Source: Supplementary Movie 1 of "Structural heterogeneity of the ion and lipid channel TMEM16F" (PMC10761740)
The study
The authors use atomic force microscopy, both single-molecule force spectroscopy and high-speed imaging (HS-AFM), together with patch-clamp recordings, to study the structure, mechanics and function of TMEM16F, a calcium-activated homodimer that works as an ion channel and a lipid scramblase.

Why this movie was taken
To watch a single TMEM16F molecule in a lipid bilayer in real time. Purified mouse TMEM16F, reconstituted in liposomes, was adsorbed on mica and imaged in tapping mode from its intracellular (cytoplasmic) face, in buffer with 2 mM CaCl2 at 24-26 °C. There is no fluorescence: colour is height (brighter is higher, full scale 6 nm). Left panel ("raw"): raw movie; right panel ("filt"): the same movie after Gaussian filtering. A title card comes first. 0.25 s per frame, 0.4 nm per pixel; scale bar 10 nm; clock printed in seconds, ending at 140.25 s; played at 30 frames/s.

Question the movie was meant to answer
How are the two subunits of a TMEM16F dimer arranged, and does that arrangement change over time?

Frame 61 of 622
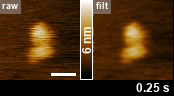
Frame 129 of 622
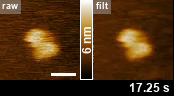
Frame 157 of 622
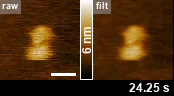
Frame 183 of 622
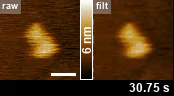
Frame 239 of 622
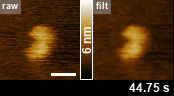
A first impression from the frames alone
The subunits repeatedly move apart and together by 1-3 nm without dissociating. Seen: the peaks merge at about 6-6.5 nm (44.75 s), lie 8-9 nm apart for seconds (36-41, 68-72 and 77-94 s), and return to 6-7 nm (95-101 and 118-131 s). Both directions occur, so this is not progressive breakdown. Known: cryo-EM dimers with and without calcium are nearly superimposable. Inference: the cytoplasmic ends, and perhaps the membrane interface, are much looser in a bilayer than the structures suggest. Mica, tip force or scan-time motion could enlarge the excursions, but states lasting many scans are hard to explain by scan-time motion.

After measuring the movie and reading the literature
Paired TMEM16F subunits loosen and tighten again
In one TMEM16F pair filmed in a membrane for 140 s, the two cell-interior domains usually sat about 7.5 nm apart, moved to 8-9 nm for many seconds and came back, as the source paper already describes.

Three tests that would settle the cause could not be run: changing the tip force, cross-linking the pair, and seeing the membrane-buried interface. What follows concerns one molecule.

TMEM16F works as a pair of subunits. Cryo-EM shows the mouse pair almost unchanged by calcium (1.2 A). The first reader saw the cytoplasmic domains of one pair move apart and return.

The motion is in the pixels. Two-peak fits to 281 raw frames give a median spacing of 7.6 nm. The pair reaches 8.95 nm at 68-72 s, holds 8.34 nm at 77-94 s, then closes to 6.95 and later 6.63 nm, against frame noise of 0.26-0.40 nm. Seven steps of at least 0.8 nm are found, four openings and three closings; noise alone would give 0.35. Outer length and the gap between lobes change accordingly. Scan direction is not the cause, since wide and compact forms occur at the same axis angle.

Some of the first account must be narrowed. The spacing is a continuum, not two states. How often the pair closes again depends on the threshold, from one to four times; only the long episode from about 35 to 96 s is found every time.

The cause is untested. AFM sees only the top surface, so tilting of a cytoplasmic domain could look like sliding of a subunit. At the 95 s closing one lobe rises by 0.6 nm, but over the movie height and spacing are only weakly related, with opposite signs in the two lobes. The authors estimate 1-3 kBT from the tip and do not exclude that it helps. The second movie cannot decide: its steps are no more frequent than noise predicts, yet its slow spread (SD 0.40 nm) is similar to the first movie's (0.49 nm), beside a growing lipid bulge.

The source paper reports the finding from this same movie: subunits swing away and back between compact and loose arrangements, with arrows in Fig. 3e and a loose state for 40% of the recording. It shows compact and loose pairs as separate molecules, and proposes a weak interface and flexible cytoplasmic domains. Fig. 4 and Supplementary Fig. S7 add no spacing trace.

What is left is numerical. Spacing and axis angle often change separately: six of seven spacing steps come without a large turn, though only three of seven are more than 3 s from one. That refines a distinction the paper already makes between sliding and rotation.

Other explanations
1. Tip- or mica-driven change of arrangement, about 22%. For: reviewer's question; the authors estimate 1-3 kBT and 'do not exclude' that it facilitates interconversion; mica support; my Movie 2 measurement does not exclude it. Against: reversible, long-lived states. Test needed: spacing at several forces; not possible here.
2. Scan geometry or tip/feedback change, about 5%. Against: 8.34 v 6.95 v 6.63 nm at -41 to -47 deg; background noise unchanged (0.24-0.26 nm). For: one lobe's height rises at the 95 s closing.
3. Two unrelated monomers held side by side, or other, about 3%. Against: never separate in 140 s.
4. Tracking noise, below 1%.
Within the best explanation, domain tilt versus true subunit sliding is undecided (about even).

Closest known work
PMC10761740 (opened): the source. Same movie, motion and inference. Left over: a spacing trace and step count; the paper sorts classes by eye.
PMC6414204 (opened, passages): mouse TMEM16F cryo-EM; calcium-bound and calcium-free dimers superimpose at 1.2 A, no loose dimer described in the passages read; lipid-like density near the interface.
TMEM16K (only through the source's Discussion, not opened): about 10 deg rotation of cytoplasmic domains and changed interface; smaller and static.
PMC9637102, PMC10423226, PMC9484709 (abstracts only): rearrangement or drug binding within subunits.

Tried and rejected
Scan-angle distortion (rejected by matched-angle comparison); noise; two discrete states (not supported); duplicated frames (none); strict repeated cycling (1-4 closings, threshold dependent). My earlier claim that Movie 2 shows little slow change in spacing is withdrawn: its slow spread is comparable and its steps are unresolvable. One Movie 2 rerun returned no numbers and was repaired in a check. Movie 2 scale from the bar (0.357 nm per displayed pixel) is uncertain by about 5%. The paper was opened before measurement was complete. Searches found no other report of TMEM16 subunits separating.

